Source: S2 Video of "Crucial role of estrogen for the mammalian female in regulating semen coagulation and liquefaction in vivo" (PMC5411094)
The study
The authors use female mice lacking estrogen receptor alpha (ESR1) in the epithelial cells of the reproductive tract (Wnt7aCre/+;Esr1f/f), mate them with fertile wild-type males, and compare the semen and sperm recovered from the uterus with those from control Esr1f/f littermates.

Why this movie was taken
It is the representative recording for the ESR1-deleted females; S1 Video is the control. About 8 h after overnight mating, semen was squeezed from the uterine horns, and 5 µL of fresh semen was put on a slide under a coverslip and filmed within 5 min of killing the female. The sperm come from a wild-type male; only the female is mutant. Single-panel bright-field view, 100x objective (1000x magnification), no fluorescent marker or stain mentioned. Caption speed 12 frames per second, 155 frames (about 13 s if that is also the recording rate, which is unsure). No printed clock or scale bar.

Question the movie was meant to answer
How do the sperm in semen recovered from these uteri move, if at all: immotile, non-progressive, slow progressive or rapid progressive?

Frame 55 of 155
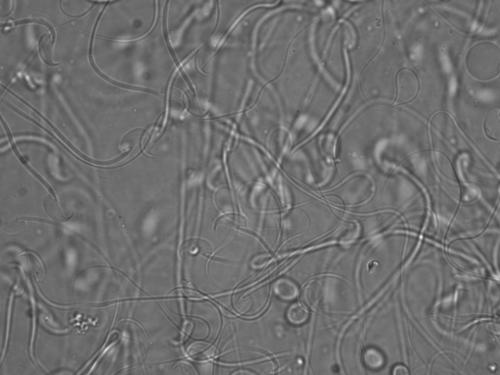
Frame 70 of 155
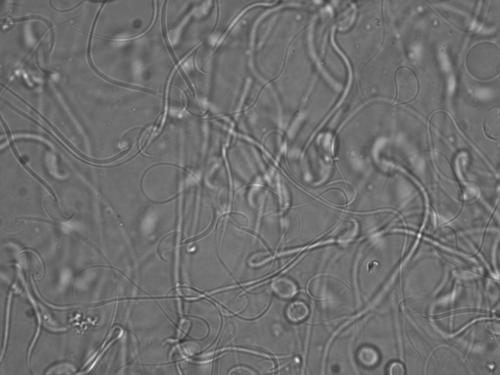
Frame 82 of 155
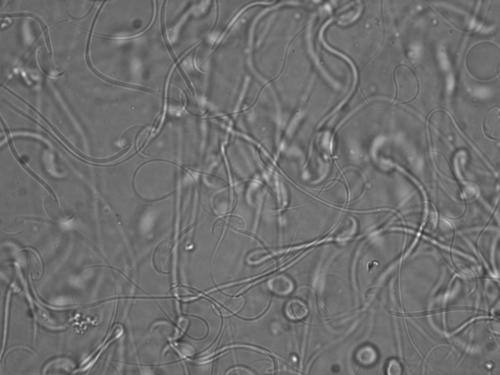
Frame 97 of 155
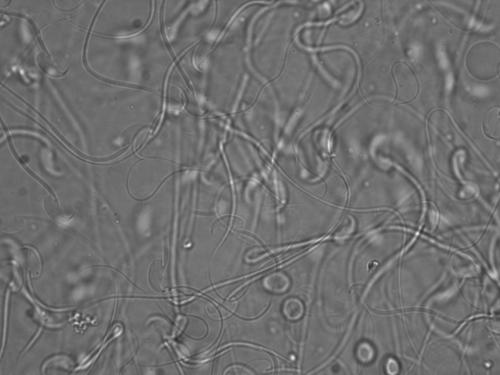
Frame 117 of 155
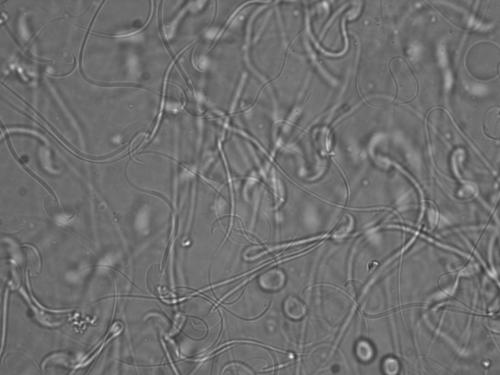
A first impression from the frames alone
Slow bend growth then whip-like reversal looks like buckling and snap-through of a flagellum held at both ends. Frames: the head stops against other cells near frames 76-82. From about frame 63 to 111 the farther part of the midpiece keeps running to the same place beside a bright head-like body, while the segment between bends from an S into a U. The midpiece then crosses to the opposite side within about four frames (near 111-115). The notes favour delayed dynein switching or recoil from a tether. Inference: a tail pinned there and a head blocked above would leave the motor shortening the distance between two fixed ends. A filament loaded in this way stores curvature and then snaps. The slow stroke could then be a mechanical product of crowding, with no dynein defect. The large opposite U that later widens and fades (117-141) would be a second loading phase, partly out of focus.

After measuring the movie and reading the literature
Blocked sperm reels in its own tail
In one sperm whose head stopped against other cells, the tail was not held fast but kept sliding forward and folded into a growing loop behind the head, until a new bend starting at the neck swung the near part of the tail the other way.

First, what is missing. This is one event in one cell. No test of force, calcium or viscosity is possible, there is no scale, and the frame rate is uncertain. The full event was not seen in the control movie (0 of 1) or in the one other crowded beating cell viewed, whose head is out of view.

The first reader proposed a tail pinned at one point and a head blocked at the other, loaded and snapping like a buckled strip.

The movement is real. After drift correction the head halts near frame 77: the neck stays 91-94 px from a gate line above the bright body. The loop wall creeps at about 1.3 px per frame, and the opposite bend then moves at up to 4-5. No skipped-time step falls between frames 74 and 121, so the fast stroke is not a splice.

The tail is not pinned. With that distance constant, the length of tail between neck and gate grows from 108 px at frame 77 to 272 px at frame 111. Jittered traces agree within about 10 px, and three further gates show the same. About 160-180 px of tail has slid through, the result the first reader named as a refutation.

The reverse bend begins near the neck while the tail farther out is still winding the other way, and arrives farther out later. The same sperm also makes slow-one-way, fast-other-way strokes before it is blocked, in 2 of 2 cycles at one position. Nearer the neck only one of the two cycles is asymmetric. The stroke after blocking is sharper, 42 against 7 degrees per frame, than before it, 20 against 5, so elastic help from the loop remains possible.

My reading, inferred, is that bends travel tipward and nearly hold their place, so the tail slides along its own track; with the head stopped, the arriving length gathers as a loop until a new bend starts at the neck. In the control a swimmer's bend is held sideways but slides back about 18 px, so the bend is only nearly fixed. A control head-attached sperm also makes a large U and reverses (by eye, one cell).

The source paper scores motility classes only (Fig 1J); Figs 6 and 8 and the text add nothing on tail movement. Snake-like sliding in thick fluid is known in bull sperm; what is left as new is the head-blocked loop, seen once.

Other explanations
(1) Snap-through between two fixed ends (first reader), about 5%. For: head fixed; about 90 degree swing in 3 frames. Against: tail slides past 4 of 4 gates; reversal starts at the neck; asymmetric strokes before the block. (2) Elastic help: self-thrust compresses the near tail against the blocked head and its release sharpens an active reversal, about 18%. For: large loop only after block; sharper swing; feed accelerates. Against: no force data; same cell already asymmetric. (3) Calcium-type asymmetric beating independent of the block: can underlie (best) and cannot be separated; not given its own share. (4) Skipped frames or focus change, about 3%: none in 74-121, but the far side after f112 is out of view. (5) Two crossing tails read as one, about 4%: traces continuous f62-f111.

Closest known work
Nearest: PMC11092832 (opened, passages): bull sperm in 1% methylcellulose; bends form at the head junction and travel tipward, tail slides along a surface like a snake. Same: bend travel and sliding. Left as new: the head is blocked and the sliding tail collects as a loop, in 1 cell. Others opened: PMC4354980 mouse sperm transiently attached to surfaces or cells keep asymmetric beating; PMC5680276 human sperm tethered by the head, discusses buckling and argues against it for steering; PMC8159377 tethered mouse sperm energetics; PMC10063217 curvature-switch model with hysteresis; PMC8048621 high load and stalled bull flagella. No match to a head-blocked sperm reeling its tail into a loop in ten searches of open titles and abstracts; that is a weak negative.

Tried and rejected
Bend energy dropped for seed kinks. Ridge tracking at y=140 and the first loop-wall track locked onto static objects; after background subtraction the fast leg at y=140 still had to be read by eye. Frame-gap explanation of the fast stroke tested and rejected. S1 'bend held in place' test: first intensity check wandered; a path trace gives trough y 115-122 in f80-f106, but x drifts 101 to 119 in f90-f106 and sits on the window edge before that, so the bend is held sideways but slides back about 18 px; it supports near-fixed, not fixed, bends. Lower-right crowded cell: arches recur near f90-94, 106-108, 122-124, 136, about every 15-16 frames, with no visible long build-up; its head is not visible, so it neither confirms nor refutes. Exact tail-tip tracking f76-f154 only suggestive.

